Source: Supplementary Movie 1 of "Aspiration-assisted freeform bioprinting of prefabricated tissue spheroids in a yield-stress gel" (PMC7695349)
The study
The authors make spheroids (dense balls of cells) from human mesenchymal stem cells (MSCs), pick them up one at a time by suction on a hollow metal nozzle (27G needle), carry them from culture medium into a yield-stress gel, and release them at chosen positions. Such a gel is solid at rest, flows where the nozzle pushes through it, and then re-solidifies. Two gels are tested: Carbopol and alginate microparticles.

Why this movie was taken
It records the printing of MSC spheroid pairs in alginate microparticles (0.5% in the study). It is a colour camera view with no fluorescent marker described; the paper gives no meaning to the colours. The printed "40X" is playback speed, not magnification. The study's usual settings were 70 mm Hg suction and 2.5 mm/s nozzle speed. There is no clock or scale bar, and the spheroid size and viewing direction for this movie are not stated.

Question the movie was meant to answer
How does spheroid placement proceed in alginate microparticles, and how well can it be seen through this gel?

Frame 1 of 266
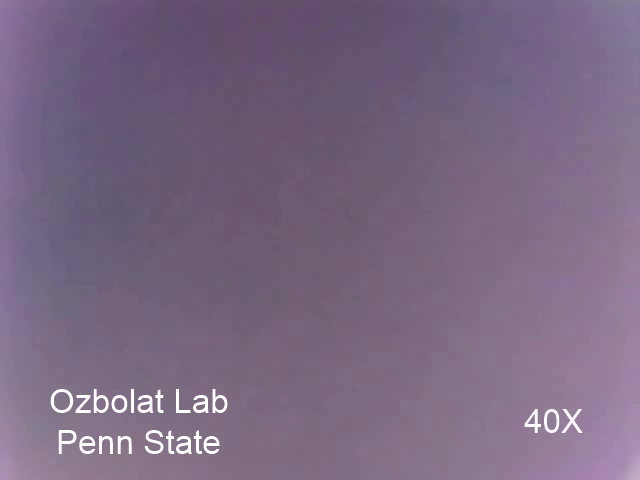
The system is a living building block and its temporary support: spheroids of human mesenchymal stem cells, to be set in pairs within a bath of packed alginate microparticles. In such spheroids, cells generally hold together through cadherin junctions, the matrix they secrete and actomyosin tension, so the ball behaves as a soft, viscoelastic tissue. That cohesion should let it survive suction at the nozzle tip, drag through the gel and release without shedding cells. The microparticles jam into a weak solid at rest, slide past one another where the nozzle's stress exceeds the yield stress, and jam again behind it, which should hold a released spheroid against gravity. If two spheroids are left touching, their cells can form new junctions and fuse, though in other spheroid systems this takes hours to days, so printing itself tests placement and not fusion.

At present the bath appears undisturbed: no spheroid, nozzle or track can be made out, only a diffuse, nearly featureless haze. Alginate grains probably scatter light at their many surfaces, which would blur anything deep inside, but defocus and video compression could contribute. The empty view therefore cannot prove that the gel contains no spheroid yet.

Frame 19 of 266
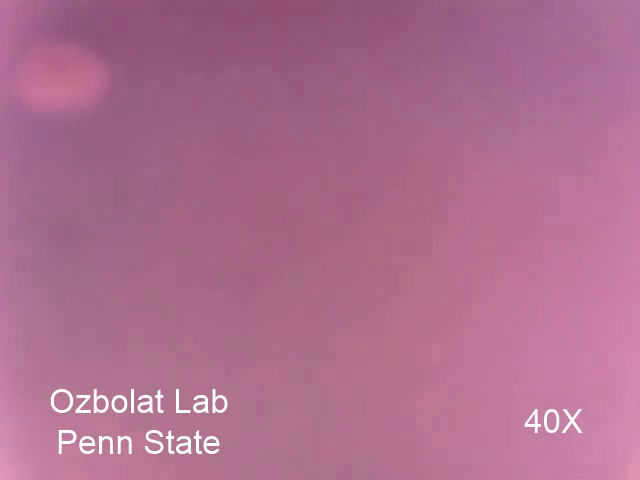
The first MSC spheroid has probably just been delivered and left in the gel. A faint pale body first emerges from the haze, then sharpens with a dark spot overlapping one edge, most likely the nozzle tip. By the last two views the spot has gone, while a compact oval body stays in almost the same place. The simplest reading is that suction was released and the nozzle withdrew, leaving the spheroid behind because the alginate grains flowed around the tip and jammed again. The field also dims while the dark spot is present and brightens after it leaves, which fits the printhead shading the bath, although camera exposure may contribute.

The spheroid remains one body with no visible trail of cells, so its junctions and matrix probably withstood the handling, though shed single cells would be invisible here. Its oval outline could reflect viewing angle or deformation. The gel reveals position and outline, but not cell detail.

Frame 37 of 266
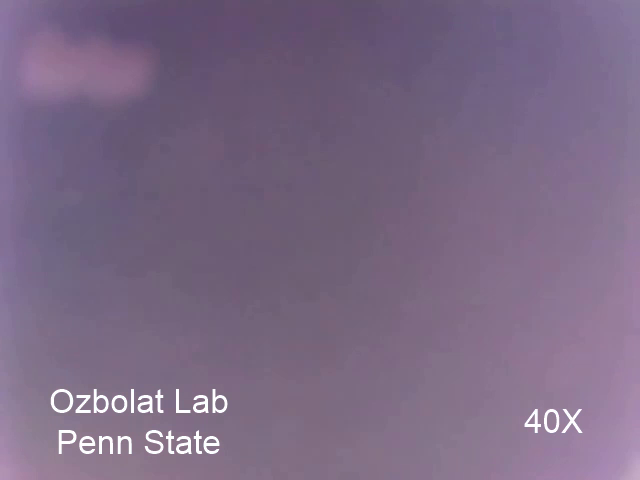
The first pair now appears complete: a second MSC spheroid has been set against the first, and the gel holds both. A faint pale body with a dark shadow approaches, then settles beside the resident spheroid as the nozzle tip sharpens over it. The tip eases about a tenth of a spheroid length toward the first spheroid and back, probably pressing the newcomer in while suction is released. It is then gone from one view to the next, leaving a two-lobed body behind.

The first spheroid largely keeps its place, so the grains around it probably yielded only locally as the nozzle arrived. Its outline does narrow and gains an angular upper edge, and the pair is shorter than two bodies of its original width end to end. The newcomer may have pressed into it, may partly overlap it in depth, or may simply be smaller.

The notch between the lobes shows two distinct bodies. Contact is likely but unproven through this haze, and too recent for tissue fusion. The overall tint change probably reflects lighting or camera adjustment, not the cells.

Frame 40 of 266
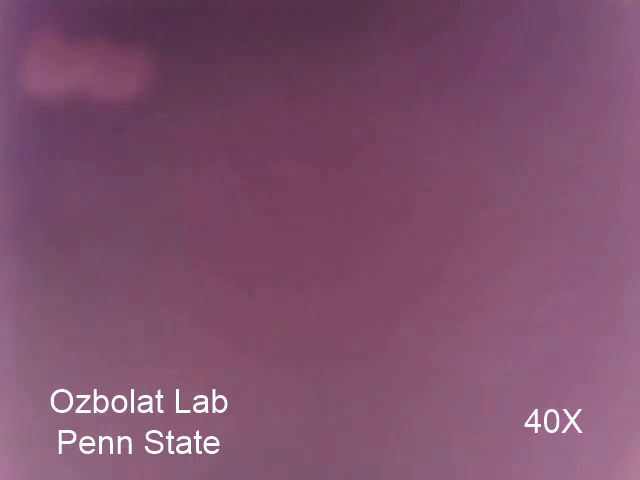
The gel is simply holding the finished pair: both MSC spheroids stay where they were left, with no visible drift, separation or rounding together. This stillness fits alginate grains that have jammed again around them. It says less about weight-bearing: the nozzle tip showed only as a round spot without a shaft, so the camera probably looks roughly along the nozzle. Cell spheroids are slightly denser than medium, but any sinking would then be movement in depth, which this view could miss.

When the field briefly brightens, a slanting dark seam and separate lower margins show up between the two bodies. This strengthens the case for two intact spheroids lying side by side or slightly overlapping in depth, with no sign of fusion. The seam then fades as the light drops, so its loss is not cells merging.

The bath darkens again by the end, perhaps because the printhead is returning, though no nozzle or new spheroid is visible and exposure changes could do the same.

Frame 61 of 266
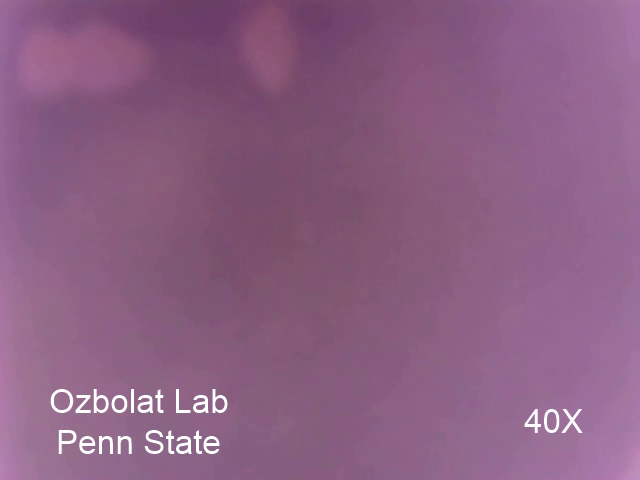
A third MSC spheroid has been delivered away from the finished pair, probably as the first half of a second pair. A blurred pale patch with a dark shadow crosses the gel first, likely the loaded nozzle out of focus. A faint body then appears beneath a small dark spot, probably the tip, and stays when the spot leaves, as expected if suction was released and the alginate grains jammed around it.

The tip then returns over the middle of this body, which briefly looks like a ring, and afterwards the spheroid stands more upright and appears about a third longer. The nozzle probably turned or stretched the soft tissue, though part of the gain may be a hidden end coming into view. It ends narrow and tapered.

The first pair did not stay entirely undisturbed. A dark spot next appears beside its newer spheroid, after which that lobe looks broader and higher and the notch sits nearer the older spheroid. The tip probably nudged it too, locally re-yielding the gel. A change this abrupt suggests mechanical rearrangement, not fusion.

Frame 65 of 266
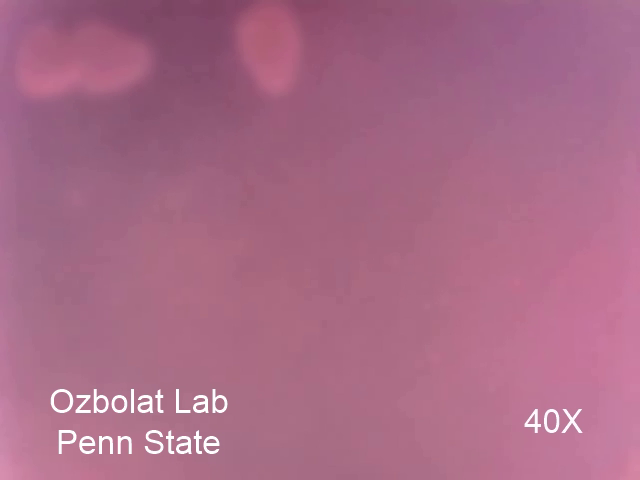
The gel is holding all three MSC spheroids where they were left while the third waits for a partner. Neither the pair nor the single spheroid visibly drifts as the bath brightens, dims and brightens again, and no nozzle or new spheroid can be made out. The alginate grains have evidently jammed around the newcomer as well, so it holds its position without suction, although movement along the viewing axis could still be missed.

In the brighter views the third spheroid looks like a fuller oval, tapered at one end, and its edge blurs and narrows again when the light drops. Its earlier slenderness was therefore partly poor contrast through the scattering gel, and the apparent widening is not evidence of elastic recovery. The remaining taper could still be handling strain or its natural shape.

The first pair keeps two rounded lower margins with a notch between them, so its recent rearrangement has stopped and there is still no sign of tissue fusion.

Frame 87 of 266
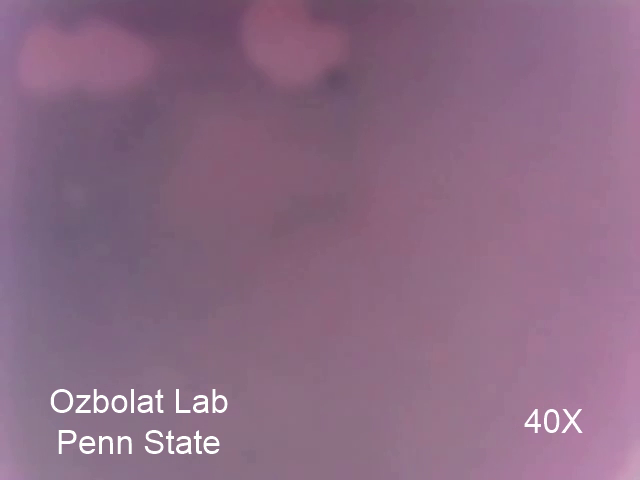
The second pair is now assembled: a fourth MSC spheroid has been placed against the third, and the nozzle then appears to adjust it. The third spheroid stays alone at first. A sharp dark spot, most likely the tip, then sits over a new pale body at its side, and when the spot leaves, the newcomer remains as a lobe angled off its neighbour, presumably released from suction and caught by re-jamming grains.

A smaller dark spot next appears at the newcomer's outer lower edge. By then that lobe sits higher and the joint outline is more compact, so the tip is probably pushing it into its partner. The first pair showed a similar sequence, which makes deliberate repositioning more likely than an accidental bump.

The third spheroid's tapered end is no longer distinct, either compressed or overlapped by the newcomer. This abrupt change is mechanical, not fusion. The first pair keeps its place and notch.

A dark patch also forms in the gel beneath the new pair as the nozzle comes in. It stays put while the tip sits, leaves and returns, so it is probably gel altered along the nozzle's route, not the tip's own shadow.

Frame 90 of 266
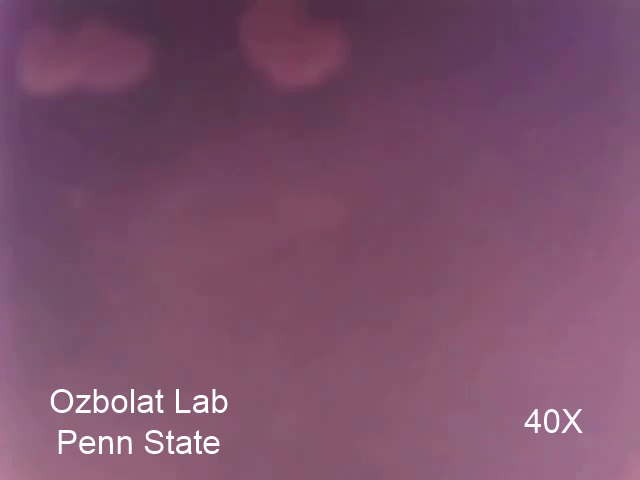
The nozzle has withdrawn and the gel now holds both pairs of MSC spheroids. The dark tip beside the fourth spheroid disappears early, and the second pair keeps its compact, angled outline without springing back or following the tip out. This is what we would expect if alginate grains jammed again around the adjusted spheroid, perhaps helped by light adhesion between the two surfaces, which these views cannot test.

As the light changes, a notch persists on the upper side of this pair and the lower lobe stands out as a brighter rim. Two bodies pressed together or partly overlapping in depth would explain this better than fusion, though the boundary between them is unclear. The first pair also keeps its place and notch.

The bath then darkens without any nozzle in view, so lighting or exposure may be the cause. A very faint pale patch lies in the gel below the second pair, just where the dark patch formed while the fourth spheroid was being delivered. The same altered gel, lit differently, explains it better than an incoming spheroid.

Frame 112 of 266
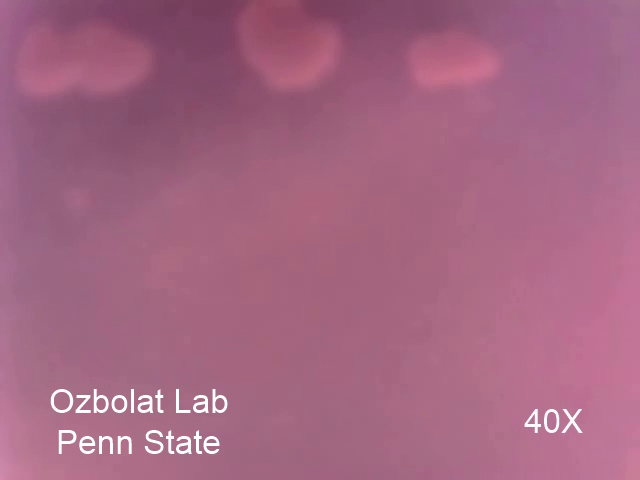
A fifth MSC spheroid is now in the gel beyond the second pair, probably the first half of a third pair. A blurred pale patch crosses near the opposite side of the bath first, perhaps the loaded nozzle out of focus. A sharp dark tip then sits over a pale body at the new site and leaves, and a flat, oblong spheroid stays behind, as expected if suction ended and the alginate grains re-jammed around it.

The tip then comes back from below, blurred at first and then sharp over the spheroid's lower edge. When it leaves again the spheroid lies a little higher, by less than a tenth of its length, with the same length and thickness. The return therefore nudged the whole body without flattening it, another place-then-adjust sequence. It ends as one compact body, with no visible fragmentation.

Both finished pairs keep their places and notches, so yielding again seems confined to the nozzle's surroundings. The patch below the second pair glows under one lighting, turns dark while the nozzle is in the bath and glows again later, always in the same place. That is a feature of the gel, not a spheroid.

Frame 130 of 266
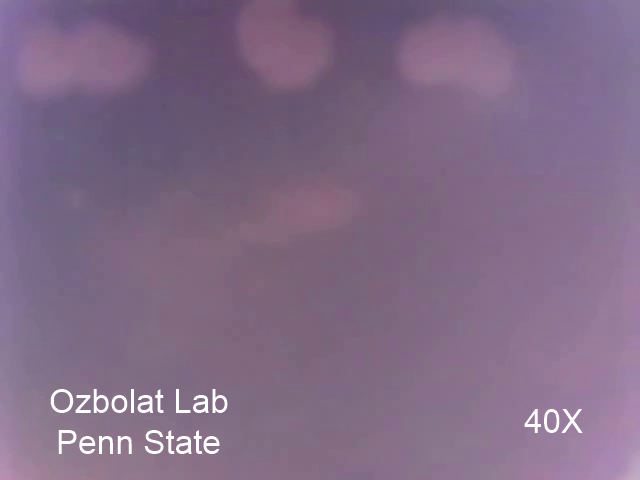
The third pair now appears complete: a sixth MSC spheroid has joined the fifth, and the gel holds them as one compact, two-lobed body. The fifth stays alone at first. A sharp dark tip then sits at the outer lower edge of an abruptly larger body, and when the tip leaves the added lobe remains, presumably released from suction as the alginate grains jammed again.

The tip soon returns, blurred, over the upper part of the new lobe, and afterwards the outer end of that lobe sits lower and the pair is slightly tilted. This looks like the same adjustment as in the other pairs.

The pair is taller than the fifth spheroid was, but only about a third longer, and its inner edge lies slightly farther from the tip. The newcomer therefore probably pushed its partner a little and overlaps it in depth. A shallow notch underneath favours two bodies, but the boundary between them is unclear, and joining this sudden is placement, not fusion.

The two older pairs hold their positions. The elongated patch below the second pair is dark through this delivery and glows at the end as the light changes, so it is again the altered gel and not an incoming spheroid.

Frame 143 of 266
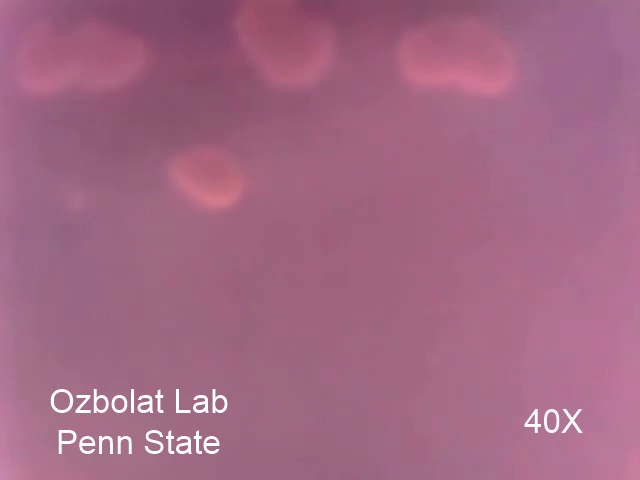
A seventh MSC spheroid has been set in the gel below and between the first two pairs, probably the first half of a fourth pair in a new row. The elongated patch seen last time turns dark again as the nozzle returns, as expected of altered gel. A diffuse pale patch near the small speck, where earlier loads also came into view, is more likely the loaded nozzle. A sharp dark tip then overlaps one side of a pale body, and when the tip leaves, a rounded spheroid remains, presumably released from suction and held by re-jammed grains.

The tip returns briefly at the lower, opposite edge, making the spheroid look crescent-shaped. The spheroid ends as a tilted oval about a tenth longer than before, with one tapered end, its centre hardly moved. The nozzle probably turned or slightly stretched it. It stays in one piece; the small pale speck nearby predates it, so it is not a fragment of it.

All three finished pairs keep their places.

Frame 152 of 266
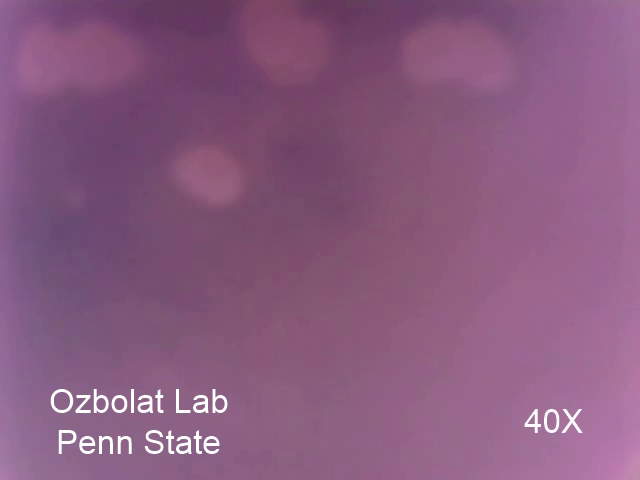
The gel is holding the seventh MSC spheroid alone while it awaits a probable partner, and nothing new has been placed. The spheroid keeps its position, tilt and tapered end as the bath dims, brightens and dims again, so the re-jammed alginate grains hold it without suction, with the usual caveat about movement in depth. Its bright lower rim comes and goes with the light, so that rim reflects illumination and not tissue reshaping. The taper persists in both bright and dim views, which favours a real shape: an irregular spheroid or handling strain that has not visibly relaxed.

Faint pale streaks light up below it in one dim view only. One runs through the old patch under the second pair, so they are better read as altered gel than as a passing load. A diffuse patch then covers the small speck, as it did before earlier deliveries, and is probably the loaded nozzle out of focus. A vague dark area beside the spheroid at the end may be the returning tip's shadow, but neither tip nor new spheroid is resolved. All three pairs keep their places, and the notches of the first and third remain visible, with no sign of fusion.

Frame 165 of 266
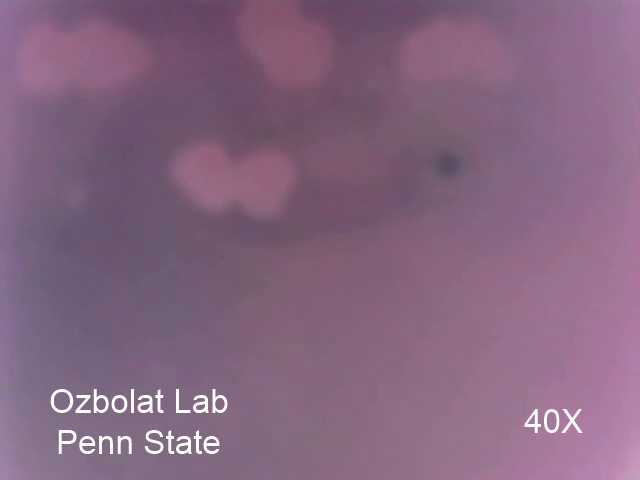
The fourth pair is now assembled: an eighth MSC spheroid sits against the seventh. The vague dark area noted last time was indeed probably the approaching nozzle, because it sharpens into the tip beside the seventh spheroid, with a partly covered pale body above it. The tip then blurs away and the newcomer stays, presumably freed from suction as the alginate grains jammed around it.

The tip soon returns in focus at the newcomer's outer side and moves inward over it, probably pressing it toward its partner, the same place-then-adjust sequence seen in earlier pairs. The newcomer ends rounder and the waist looks fuller, yet the pair's overall length barely changes, so any push rotated or slightly squeezed the tissue more than it displaced it. Notches above and below still mark two bodies, so contact is likely but fusion is not shown.

The tip is now blurred below the third pair, with no spheroid resolved on it. A faint curved dark band between it and the new pair could be disturbed gel or the nozzle's shadow. The older pairs keep their places.

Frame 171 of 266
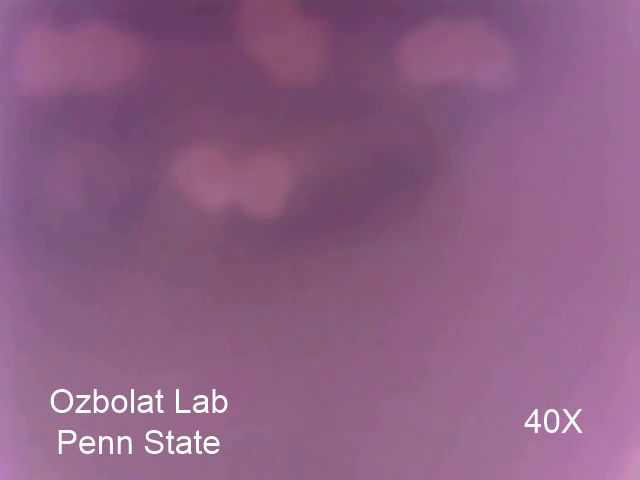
The gel is holding the fourth pair of MSC spheroids without the nozzle, and no new spheroid has been left. The tip below the third pair is gone and nothing remains where it was, so that was probably a retreat and not a delivery. Both lobes of the new pair keep their positions and the notch between them, with no spring-back or fusion.

Just beside the eighth spheroid, a curved streak glows in the brighter views, stretches into a longer pale streak beneath it in one dimmer view and becomes a dark band in the last. Because it outlasts the tip and runs along the way the tip left, the dark band noted earlier is better read as altered gel than as the nozzle's shadow: perhaps a track where alginate grains have not fully closed, or a pocket of carried-over medium. The older patch under the second pair changed with the light in a similar way. The streak never shows a spheroid's outline, which argues against a ninth spheroid or torn tissue.

A faint pale patch near the old speck at the end, where earlier loads came into view, is probably an approaching load. The older pairs stay put.

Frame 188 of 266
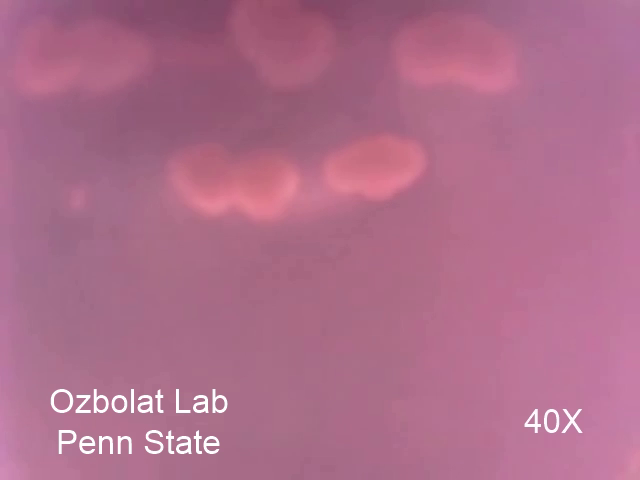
A ninth MSC spheroid has been set in the gel below the third pair, a clear gap away from the fourth, so it is probably the first half of a fifth pair. A sharp tip overlaps its lower edge, slides downward carrying the body a little with it, and leaves an oval that the alginate grains apparently hold without suction.

The nozzle then comes back three times: sharp over the lower edge, as a small spot at the upper edge, and blurred over the middle. No further pale load is seen with it, so these are probably adjustments and not another delivery. The spheroid ends slightly nearer the fourth pair. A small bulge marks its lower margin only after the last touch, while the light is still low, so tissue pushed by the nozzle explains it better than an old irregularity exposed by brighter light. The body is longer than either lobe next door, but on release it appeared about as large as the first spheroid, so it need not be two.

The dark band beneath persists, then a glow bridges the gap when the light rises, supporting altered gel or carried-over medium. The four older pairs keep their places.

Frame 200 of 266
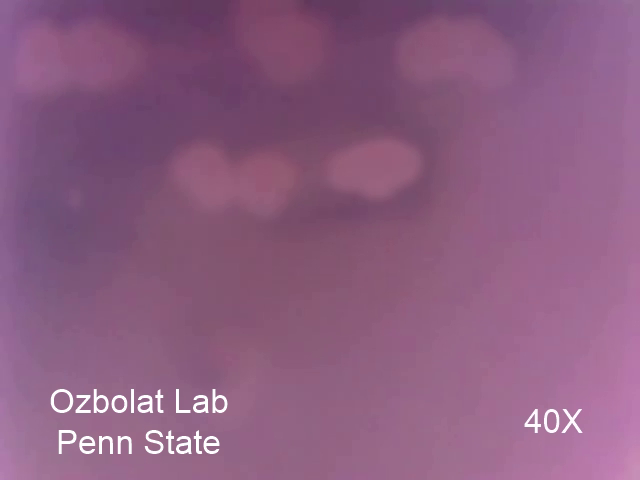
The gel is holding the ninth MSC spheroid alone, with no partner delivered. It keeps its place, tilt and gap from the fourth pair through several lighting changes, so the alginate grains appear to hold it without suction. Its lower bulge softens in the glowing views but returns as a blunt point when the bath darkens. Since the bulge followed a touch by the nozzle, this favours handling strain that the tissue has not visibly rounded away.

The streak under the eighth and ninth spheroids stays put but changes contrast: it glows in some dim views, bridges the gap in bright ones and ends as a dark band. Brightness alone cannot explain this, so lighting direction probably matters too. An unclosed nozzle track or a pocket of medium could bend light this way, and nothing in it looks like tissue.

The older pairs hold their places. A very faint patch well below the fourth pair may be an approaching load.

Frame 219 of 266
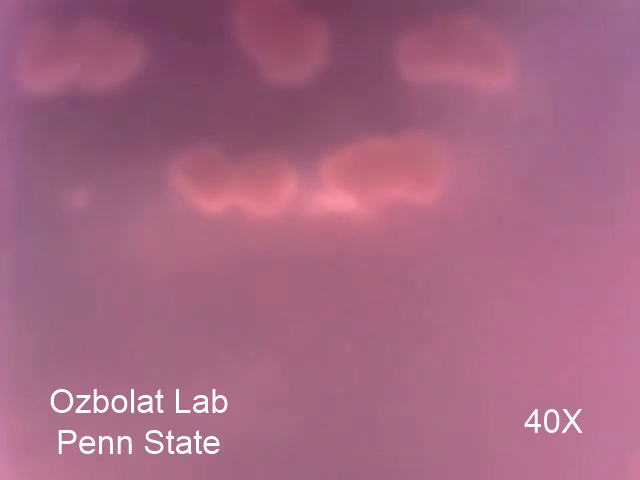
The fifth pair now appears complete: a tenth MSC spheroid sits against the ninth. The nozzle tip appears blurred at the ninth's outer side, then sharpens with a partly covered pale body around it. When the tip leaves, a narrow lobe remains, faint and with a visible seam, presumably released from suction and caught as the alginate grains jammed again.

The tip then returns, first blurred and then sharp, at the outer edge of this lobe. After it leaves, that edge lies closer in by about a fifth of the ninth's length, while the ninth's far end moves about half as far toward the fourth pair. The nozzle therefore pressed the newcomer into its partner and pushed the ninth along as the gel yielded. Because the lobe adds much less than a full spheroid's width, the newcomer probably also overlaps its partner in depth. Brighter light hides the seam but leaves notches above and below, so this is placement, not fusion.

That light also makes the streak in the gap glow without a spheroid outline, again suggesting altered gel or trapped medium. The older pairs stay put.

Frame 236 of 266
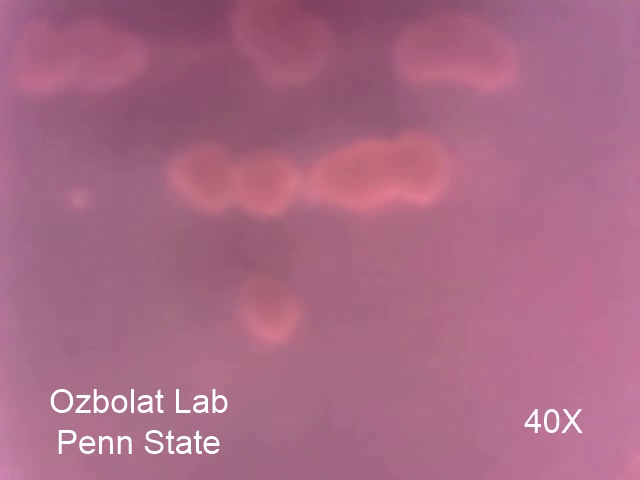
The gel has received an eleventh MSC spheroid, below the fourth pair and probably the first half of a sixth pair in a new row. A faint patch comes into focus as a pale crescent around the dark tip. Once the tip leaves, the spheroid stays in almost the same place, consistent with suction release and re-jamming of the alginate grains. The crescent was mostly tissue partly hidden by the tip, but the remaining downward taper could be handling strain or natural shape.

The nozzle's arrival also disturbs the gel nearby. As the tip settles over the eleventh, the ninth spheroid's inner end drops slightly and moves toward the eighth by about a tenth of the ninth's length, while the tenth's outer edge stays put. The shift shows when views under matching light are compared and remains after the tip leaves, so local flow probably tilted or stretched the ninth.

The streak first glows beneath both pairs, then darkens, and its glow in the gap has largely gone in the final bright view. The ninth's movement may have closed or covered that part of the track, but lighting alone also changes its contrast. Both lower pairs keep their notches, so there is no evidence of fusion.

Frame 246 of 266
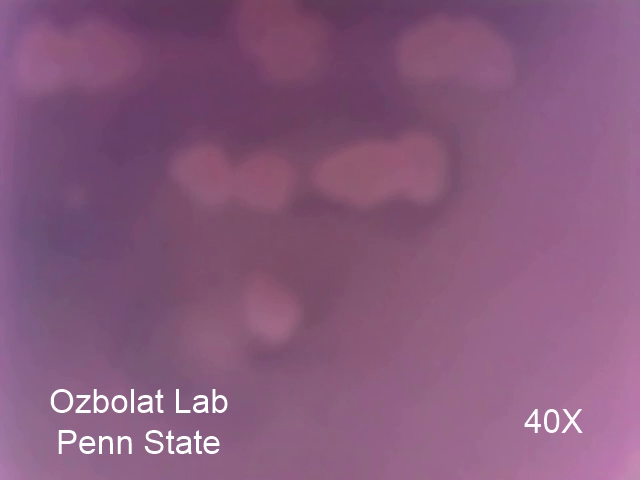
The gel is holding the eleventh MSC spheroid while its partner is probably on its way. The eleventh keeps its place and downward taper as the light changes, so the re-jammed alginate grains are holding it. By the end a blurred pale patch lies beside its lower edge, on the side facing the old speck, having moved closer over the last views. It is most likely a loaded nozzle still out of focus, but neither tip nor spheroid is resolved and nothing has been placed.

The ninth spheroid stays in its new position. Its gap from the eighth looks widest when the brightest light fades, yet is still clearly narrower than before the eleventh arrived, so the gel has kept the displacement instead of springing back.

The streak under the fourth and fifth pairs glows again when the bath dims, so it has not closed along its whole length. A similar oblique glow now flanks the eleventh. Nozzle tracks or carried-over medium could explain both streaks, though light passing around the printhead could contribute. All the pairs stay put, with no evidence of fusion.

